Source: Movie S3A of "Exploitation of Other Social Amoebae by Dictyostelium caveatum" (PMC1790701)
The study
The authors mix the predatory social amoeba D. caveatum with other social amoebae, mainly D. discoideum, and use live-cell microscopy to examine how it feeds on them and what it does to their development.

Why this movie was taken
It is the control without D. caveatum, for comparison with a mixed culture. D. discoideum DH1 cells carrying plasmids for CFP under the prespore promoter pspA and YFP under the prestalk promoter ecmA were mixed together and starved on 2% Phytagel in buffer. Top left is the transmitted-light (phase contrast) view; top right and bottom right are greyscale fluorescence views, presumably the two reporters, but which is CFP and which is YFP is not labelled. Bottom left is blank. 5× objective; images were recorded every 45 s, but the movie's 349 frames span a printed clock of 00:00:00 to 36:02:30 (HH:MM:SS), about 6 min per frame. Zero is the start of recording. No scale bar is visible.

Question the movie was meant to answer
In starving D. discoideum alone, when and where do the two reporters appear, and how do the cells move and change arrangement over time?

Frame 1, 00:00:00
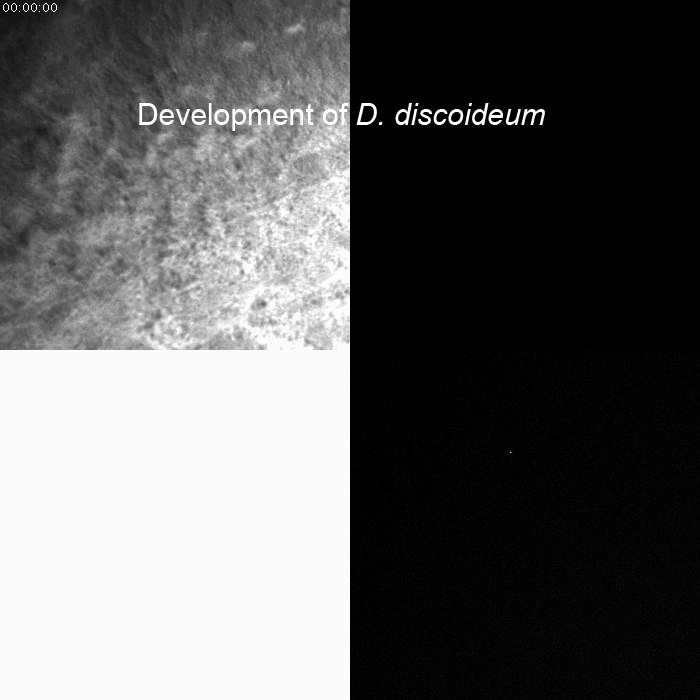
The system is a population of *D. discoideum* amoebae that live singly while food lasts and build a multicellular body once it runs out. From other work, starvation switches on the cAMP machinery: cells secrete cAMP in pulses, neighbours sense it through surface receptors, relay it and crawl toward its source, so waves gather streams of cells into mounds. There the cells adhere and diverge into prestalk cells, which express the matrix gene ecmA and mostly form the tip, and prespore cells, which express the surface glycoprotein gene pspA. The mound can then become a migrating slug and finally a stalk topped with spores. The two promoter reporters therefore act as clocks and maps of cell fate, and this predator-free culture sets the normal timetable.

At the start of recording the amoebae are still at the pre-aggregation stage. They cover the gel as a dense, finely mottled layer with no clear streams, mounds or tips; the patchiness probably reflects uneven cell density, and single cells are not resolved. Both fluorescence views are essentially dark, as expected if neither cell-type promoter has yet produced detectable protein. The lone point in one view is too small and isolated to count as expression.

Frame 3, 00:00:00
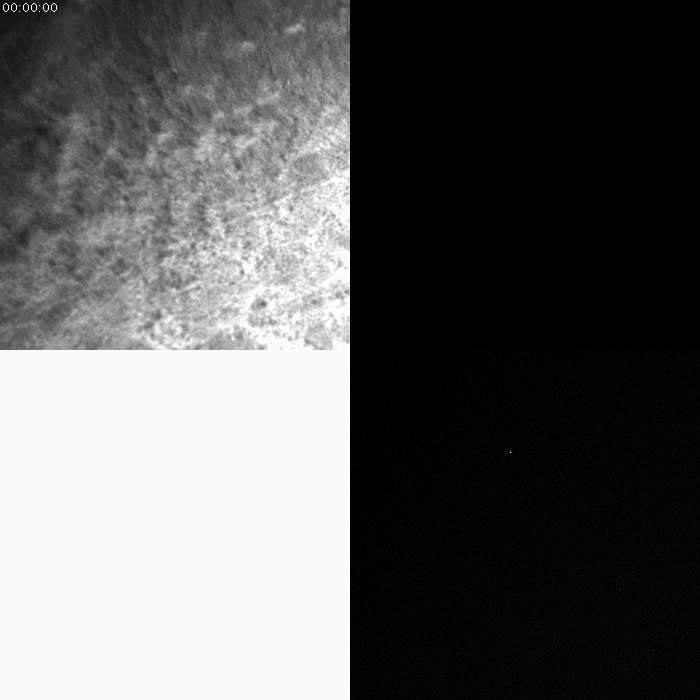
The amoebae have not moved on from the undifferentiated starting layer: the clock still reads zero and the cell layer is the same in every detail, so no developmental time has passed and the stillness says nothing about whether the cells are motile or signalling.

What is new is the key to the reporters, because title captions shown briefly over this opening image assign the upper fluorescence view to CFP from the prespore promoter pspA and the lower one to YFP from the prestalk promoter ecmA, settling what the background left open. Both are dark, so neither fate is detectably switched on in this population at the outset. The lone unmoving point lies in the prestalk view; with the image itself held still, its persistence cannot tell a stray bright cell from a speck or a detector fault, and it remains too little to call ecmA expression.

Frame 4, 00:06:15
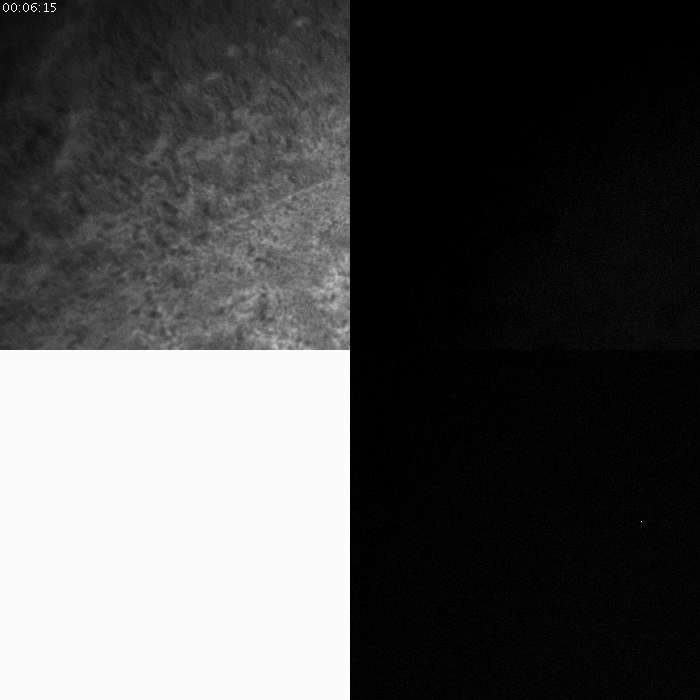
The amoebae are probably crawling over one another within the layer but have not begun to aggregate. The fine mottling has rearranged in six minutes while a straight line in the gel stays roughly in place, so cell movement is likelier than a shift of the whole field. Known crawling speeds, around 10 µm per minute, would carry a cell several body lengths in this time. A slight focus change could add to the difference, and the overall dimming is lighting, not thinning of the layer. No streams or centres show that cAMP relay is yet organising the movement.

Neither fate has switched on: the very faint, structureless haze in the pspA view follows the lighting gradient and is probably background. The earlier point in the ecmA view has gone and another appears too far away for a crawling cell, so these are probably detector noise.

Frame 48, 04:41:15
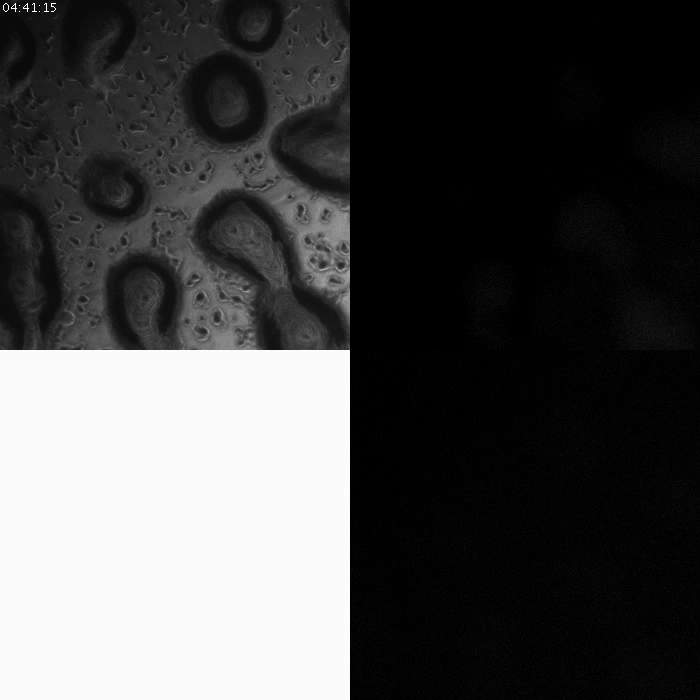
The amoebae have aggregated: a continuous layer has become separate mounds on nearly bare gel. For most of the first hour the layer only coarsened; by about 1 h 40 it folded into ridges, then into broad curving streams that broke apart around 3 h and contracted into mounds. This is what cAMP relay and chemotaxis would produce, with cell adhesion holding the streams together, though the waves themselves are not visible. Between 4 h and now the mounds have mostly rounded up and their dark rims have thickened, probably because steeper sides deflect light as cells pile higher. Their concentric grain suggests circling cells, as known from other mounds. Scattered small cells or clumps remain outside.

Neither fate is clearly on. The faint pspA-view haze now matches the mounds, so some of what I earlier called background probably came from cells; piled-up autofluorescence is likelier than early prespore expression. The ecmA view stays essentially dark, so aggregation precedes detectable expression.

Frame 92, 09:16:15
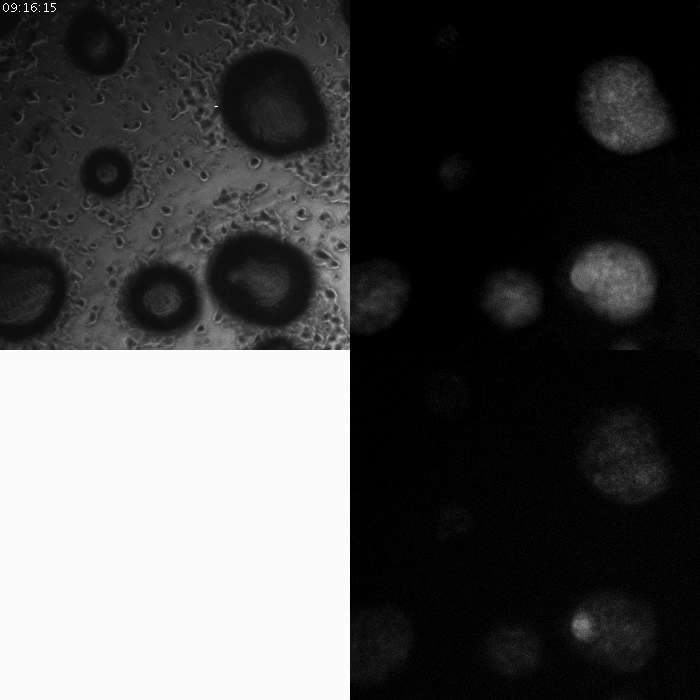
The mounds are now switching on cell-type genes, prespore first, and one has begun to form a tip. The pspA reporter stays at its earlier haze until past 6 h, which supports autofluorescence as that haze's source. The authors' caption marks the start of differentiation at 5:56, but the signal rises only from about 6:27, in all the larger mounds together, and is strong by 8:30; CFP takes time to be made and mature.

Diffuse ecmA signal follows about an hour later. It climbs from about 6% to nearly 40% of the pspA rise, whereas bleed-through would keep a fixed share, so scattered cells have probably switched ecmA on. From about 8:50 a compact ecmA focus forms on a smooth bulge of a fused mound: probably the tip. Prestalk cells are known to sort to the tip, but local induction is not excluded. The bulge is also bright in the pspA view, so the fates are not cleanly separated, or the signals overlap optically.

Meanwhile the two-lobed aggregate rounds up and two others merge by 8:30. The two smallest mounds instead open into thin rings around 7 h, break into curls by 7:50 and contract into compact mounds by about 8:30, shedding cells onto the gel. They stay nearly dark in both views. A circling mound with few cells may have lost its middle, but that is a guess.

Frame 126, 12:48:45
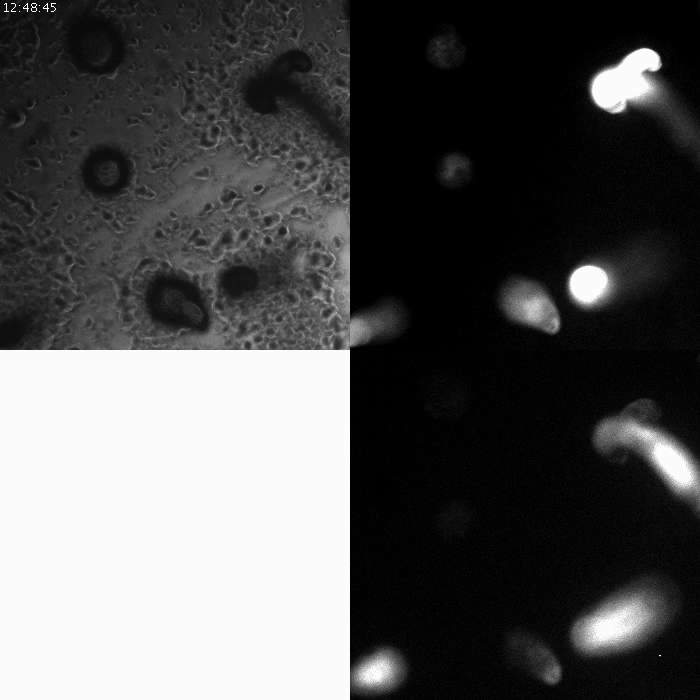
The large mounds have become tipped fingers with separated cell types, ending the earlier overlap. The lower large mound extends first: its ecmA focus brightens, swings to the opposite side by 10:25, and leads an elongating body. The upper one divides by then into two bodies, each with its own ecmA focus, implying two organising tips. By 11 h, an ecmA-rich end opposes a pspA-rich one, probably through prestalk sorting, though local induction could contribute. These bodies then shrink on the gel while their ecmA ends blur, probably because the fingers rise out of focus. The upper pair meet by about 12:10, but overlap cannot be told from fusion. No stalk or spore head is clear.

The mid-sized mound rotates before forming a tip, as the authors' caption says. Its mottled pspA pattern turns in one sense, by about 50° per six-minute step near 10:35, 25° by 11:15 and 9° by 12:15, then stops around 12:30 as an ecmA-bright point appears, over three hours after the first tip. In other mounds, cells circle for hours while prestalk cells move to the centre and top (PMC9623536); here the slowing suggests that circling gives way to movement toward the new tip. The smallest mounds stay round, with faint pspA signal and little ecmA, so the population is not synchronous.

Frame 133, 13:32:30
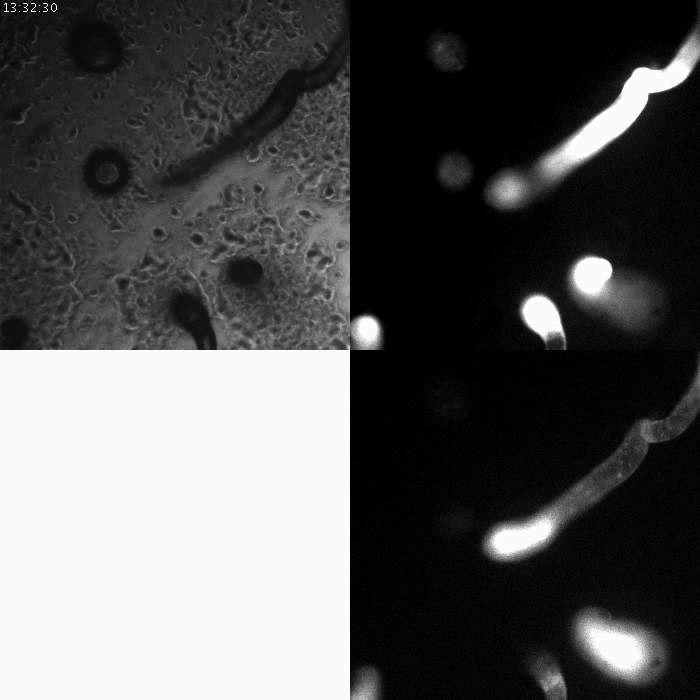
The upper body has become a long crawling slug, with prestalk cells in front and prespore cells behind. Its pspA lobes merge into one smooth mass by about 13 h, favouring fusion over mere overlap. The body then changes direction: its raised ecmA finger had pointed out of view, but by 13:20 an ecmA front heads the opposite way, trailing a pspA-rich body. Probably the finger swung over and settled onto the gel, though another slug entering is not excluded. The front then advances rapidly while a kink behind it stays put. Cells probably stream through that bend inside the slime sheath, which in other slugs stays still on the substrate; stretching could contribute.

The mid-sized mound now extends a finger. Its pspA signal brightens sharply but is nearly absent from the ecmA-positive tip, so the fates are separating; compaction may add to the brightening. The lower finger swings its blurred ecmA end around a compact pspA base, apparently still raised. The smallest mounds remain round and weakly labelled.

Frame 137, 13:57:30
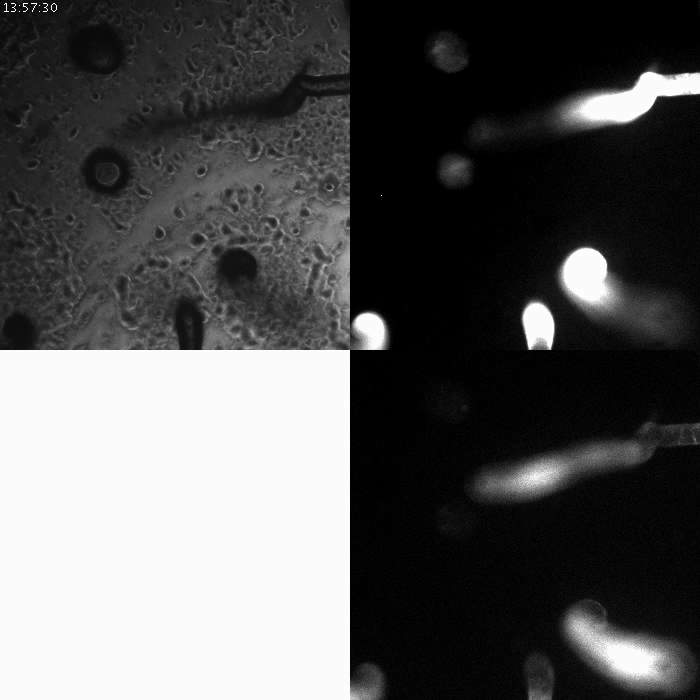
The upper slug's prestalk front has probably lifted off the gel, so its rapid crawl gives way to a swing in place. Until 13:38 the ecmA-rich front is sharp and low. By 13:45 it blurs and dims, in transmitted light too, then sweeps sideways past a small mound with little further advance. Slug tips are known to lift this way. The dimming is therefore probably defocus, not lost expression, and the blur makes the seemingly longer ecmA zone unreliable.

The kink still holds its place, but the tail behind it pivots and thins. So the bend is anchored while the tail is not, which qualifies my picture of a sheath fixed along its length. The thinning fits prespore cells moving forward or the tail being stretched.

The lower finger lengthens over its rounded pspA base, still raised. The mid-sized mound's finger straightens as its prespore rear follows the tip. The smallest mounds remain arrested or delayed.

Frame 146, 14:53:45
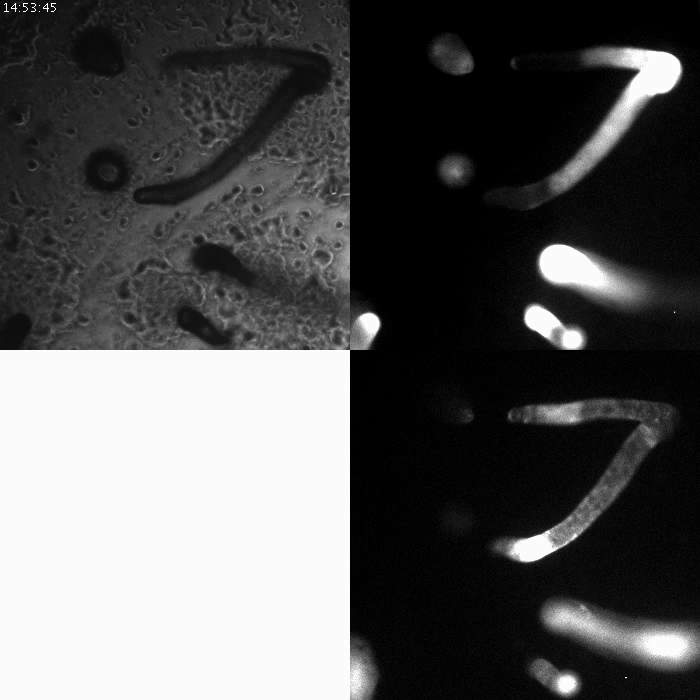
The upper slug proves to have two prestalk fronts sharing one prespore mass. Between 14:10 and 14:22 its supposed tail swings round and draws in, bringing an ecmA-rich end into view. By 14:35 this end is a second raised finger, and by 14:53 both arms are sharp, apparently settled on the gel, diverging from a pspA-bright bend. What I called a tail was therefore probably a second body joined rear to rear, consistent with the two tips that met earlier; a new tip arising from the rear is not excluded. Each front probably leads its own cells, which could split the body.

In focus, the ecmA and pspA zones have clear boundaries. Speckled ecmA signal behind them may be anterior-like cells, known from other slugs, or bleed-through.

The lower finger's round pspA base becomes teardrop-shaped, as prespore cells probably follow its raised tip. The uppermost small mound grows a point with faint ecmA, so it was delayed, not arrested; its neighbour stays round.

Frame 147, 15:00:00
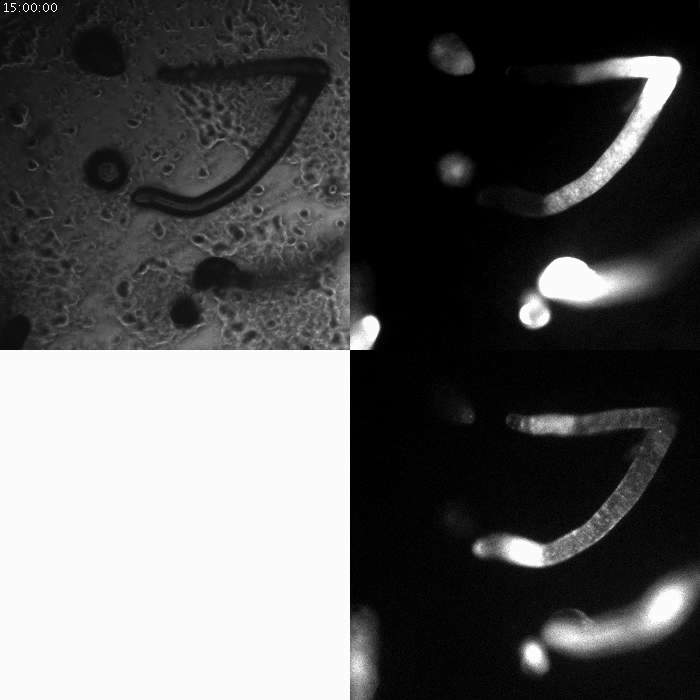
The upper slug's prespore mass is probably draining from the bend into both arms. The swollen pspA-bright corner narrows to a sharp elbow that holds its place. The lower front creeps forward and its arm bows sideways, while the upper front mainly swings. The body has not split, and the elbow's straightening could account for some of the narrowing. A faint pspA- and ecmA-labelled patch beside the elbow, where the arm lay, may be cells or sheath left behind. The boundary between ecmA and pspA zones stays sharp, so movement is not mixing the fates.

The small finger beside the lower finger's base probably rears upright: its length vanishes into a pspA ring with a dim centre, and an ecmA spot lies slightly off it, as expected for a finger seen nearly end-on. Six minutes is short for complete retraction.

The lower finger sweeps its raised ecmA end around, and its base rounds up again, so the earlier teardrop was not steady prespore advance toward the tip. The smallest mounds barely change.

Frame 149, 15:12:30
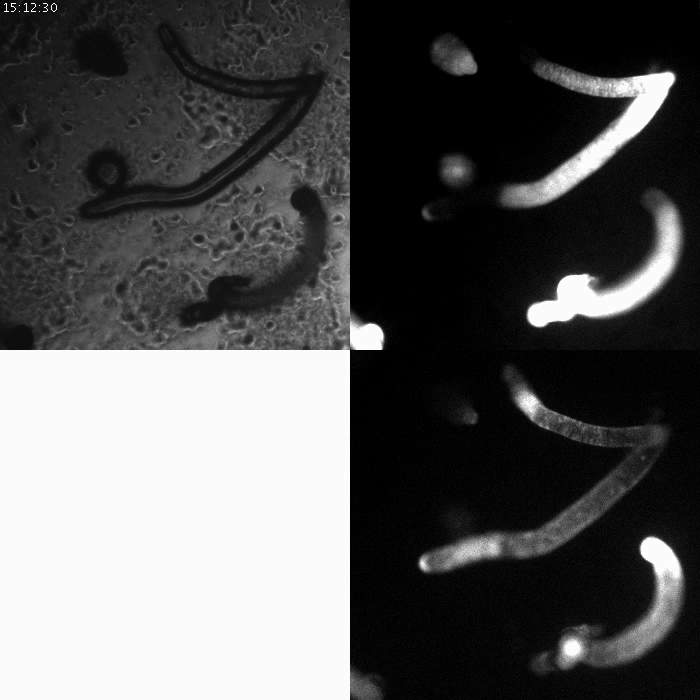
The slug's two fronts are now pulling the shared body apart unevenly. The lower front resumes its advance and passes a small mound without taking it in. Its prespore zone follows, so this is migration of the arm, not just stretching of the tip. The upper front turns away, and its prespore zone looks thinner and dimmer than the still bright lower arm. Focus may contribute, and pspA-bright cells still lie in both arms, so how the two tips are dividing the prespore cells cannot yet be read. The elbow shrinks to a point that barely moves, with faint material outside it, probably shed sheath or cells; it has not parted. The authors' labels confirm the prestalk and prespore zones.

The lower finger's raised end comes into sharper focus as a curled body with an ecmA-rich tip, so it is probably lowering toward the gel while prespore cells leave its shrinking base. The small finger lengthens again, supporting rearing over retraction, and its ecmA tip now overlaps that base; contact is likely, fusion unproven.

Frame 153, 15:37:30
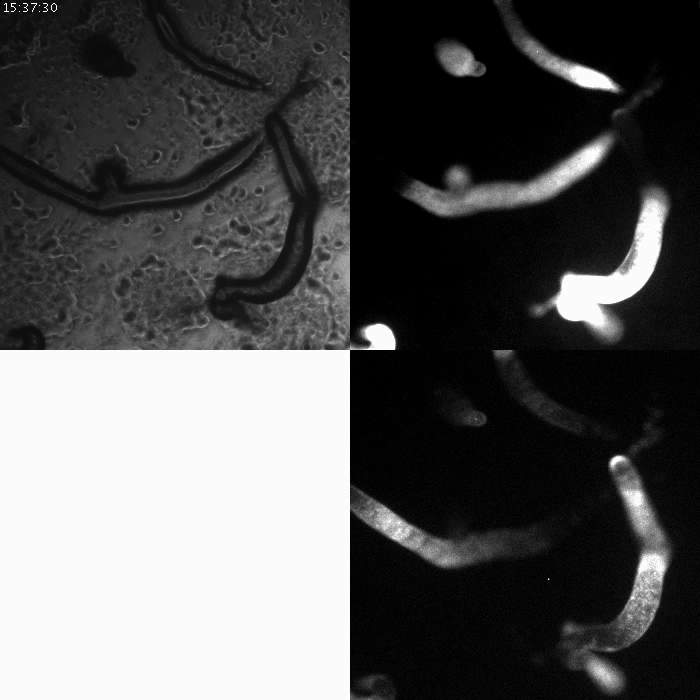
The shared slug has split into two, each led by its own prestalk front, as expected when cells at the elbow follow opposing tips until their adhesion fails. The lower body's rear narrows to a strand by 15:25, parts by about 15:31 and leaves faint debris, probably sheath and stragglers. Both fronts then move out of view. The upper slug's tapered rear is now intensely pspA-positive, so both tips have kept a substantial prespore share.

The lower half has also made contact with the small mound it passed: a neck of cells joins them from about 15:25, and by now the mound sits against the slug's flank, an early sign that it may be drawn in.

The lower finger has settled onto the gel and become a slug, sharp by 15:25. Its pspA-poor prestalk front reaches the fresh remnant by 15:37, by chance or perhaps by attraction; fusion is not evident. Behind it, the small finger's pspA-bright rear draws in, leaving a thin trail, while an ecmA-rich tip emerges from the base's other side. It was probably not absorbed and keeps its own organising tip. The uppermost mound's nipple becomes distinct, with faint ecmA.

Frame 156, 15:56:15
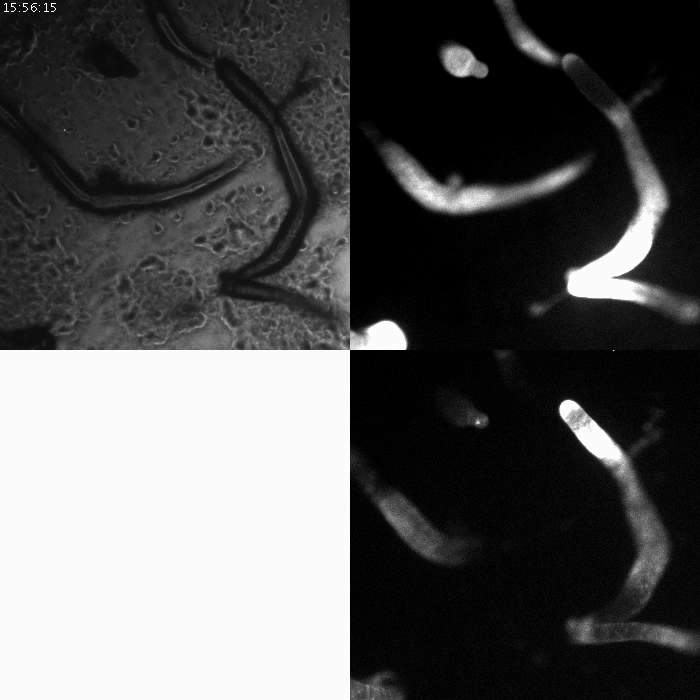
The lower slug now migrates as a polarised body: its tip passes the remnant and closes on the upper slug's withdrawing rear, without evident fusion. It may be tracking that slug's signals or sheath, or simply taking the same route. Its bend stays put while pspA-positive cells move through it, and the once sharp rear boundary of the prestalk zone becomes a long stretch moderate in both reporters, through mixing or thinning. The ecmA tip brightens sharply by 15:50 and keeps a dim band just behind it, so this band travels with the prestalk cells. Focus may add to the brightening.

At its rear, the second ecmA tip extends away, drawing pspA-bright cells from the shared base, which sharpens into an elbow. This resembles the earlier pair before it split.

The departing lower half of that pair thins behind as its cells move forward, and the small mound beside it protrudes less, probably overrun or absorbed. The uppermost mound's nipple gains a small ecmA-bright point.

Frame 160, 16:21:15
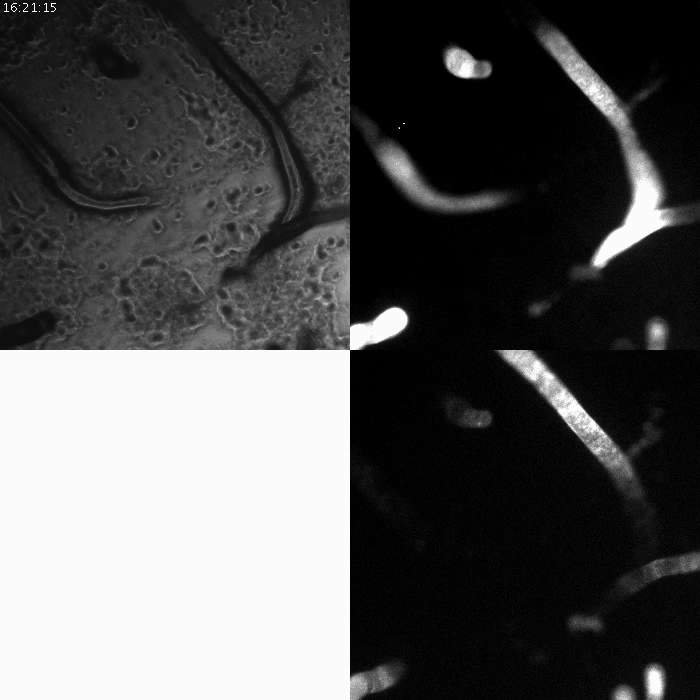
The paired slugs now draw their rears forward while still in contact. As the second slug's arm swings across, the two pspA-bright rears close from an elbow into a fork with one stem, which then shortens and narrows. Adhesion may hold them, but side-by-side overlap is as possible, because a separate ecmA-labelled band still runs from the second arm into the stem.

By 16:15 the retreating stem leaves behind an ecmA-positive, pspA-poor patch. It probably contains rearguard cells, prestalk-related cells that other slugs also shed, rather than sheath alone.

The leading slug's tip leaves the field. Its mixed-reporter zone moves forward and its rear becomes ecmA-poor; the granular ecmA signal favours intermingled cells over simple thinning.

The slug departing on the other side withdraws its rear, and its ecmA signal fades as less-labelled cells replace the earlier ones. The small mound joined to its flank shrinks steadily and is gone by about 16:08, leaving only scattered cells or debris, as expected if most of its cells streamed into the slug. Two further ecmA-bright tips enter from below, while the uppermost mound's nipple lengthens slightly.

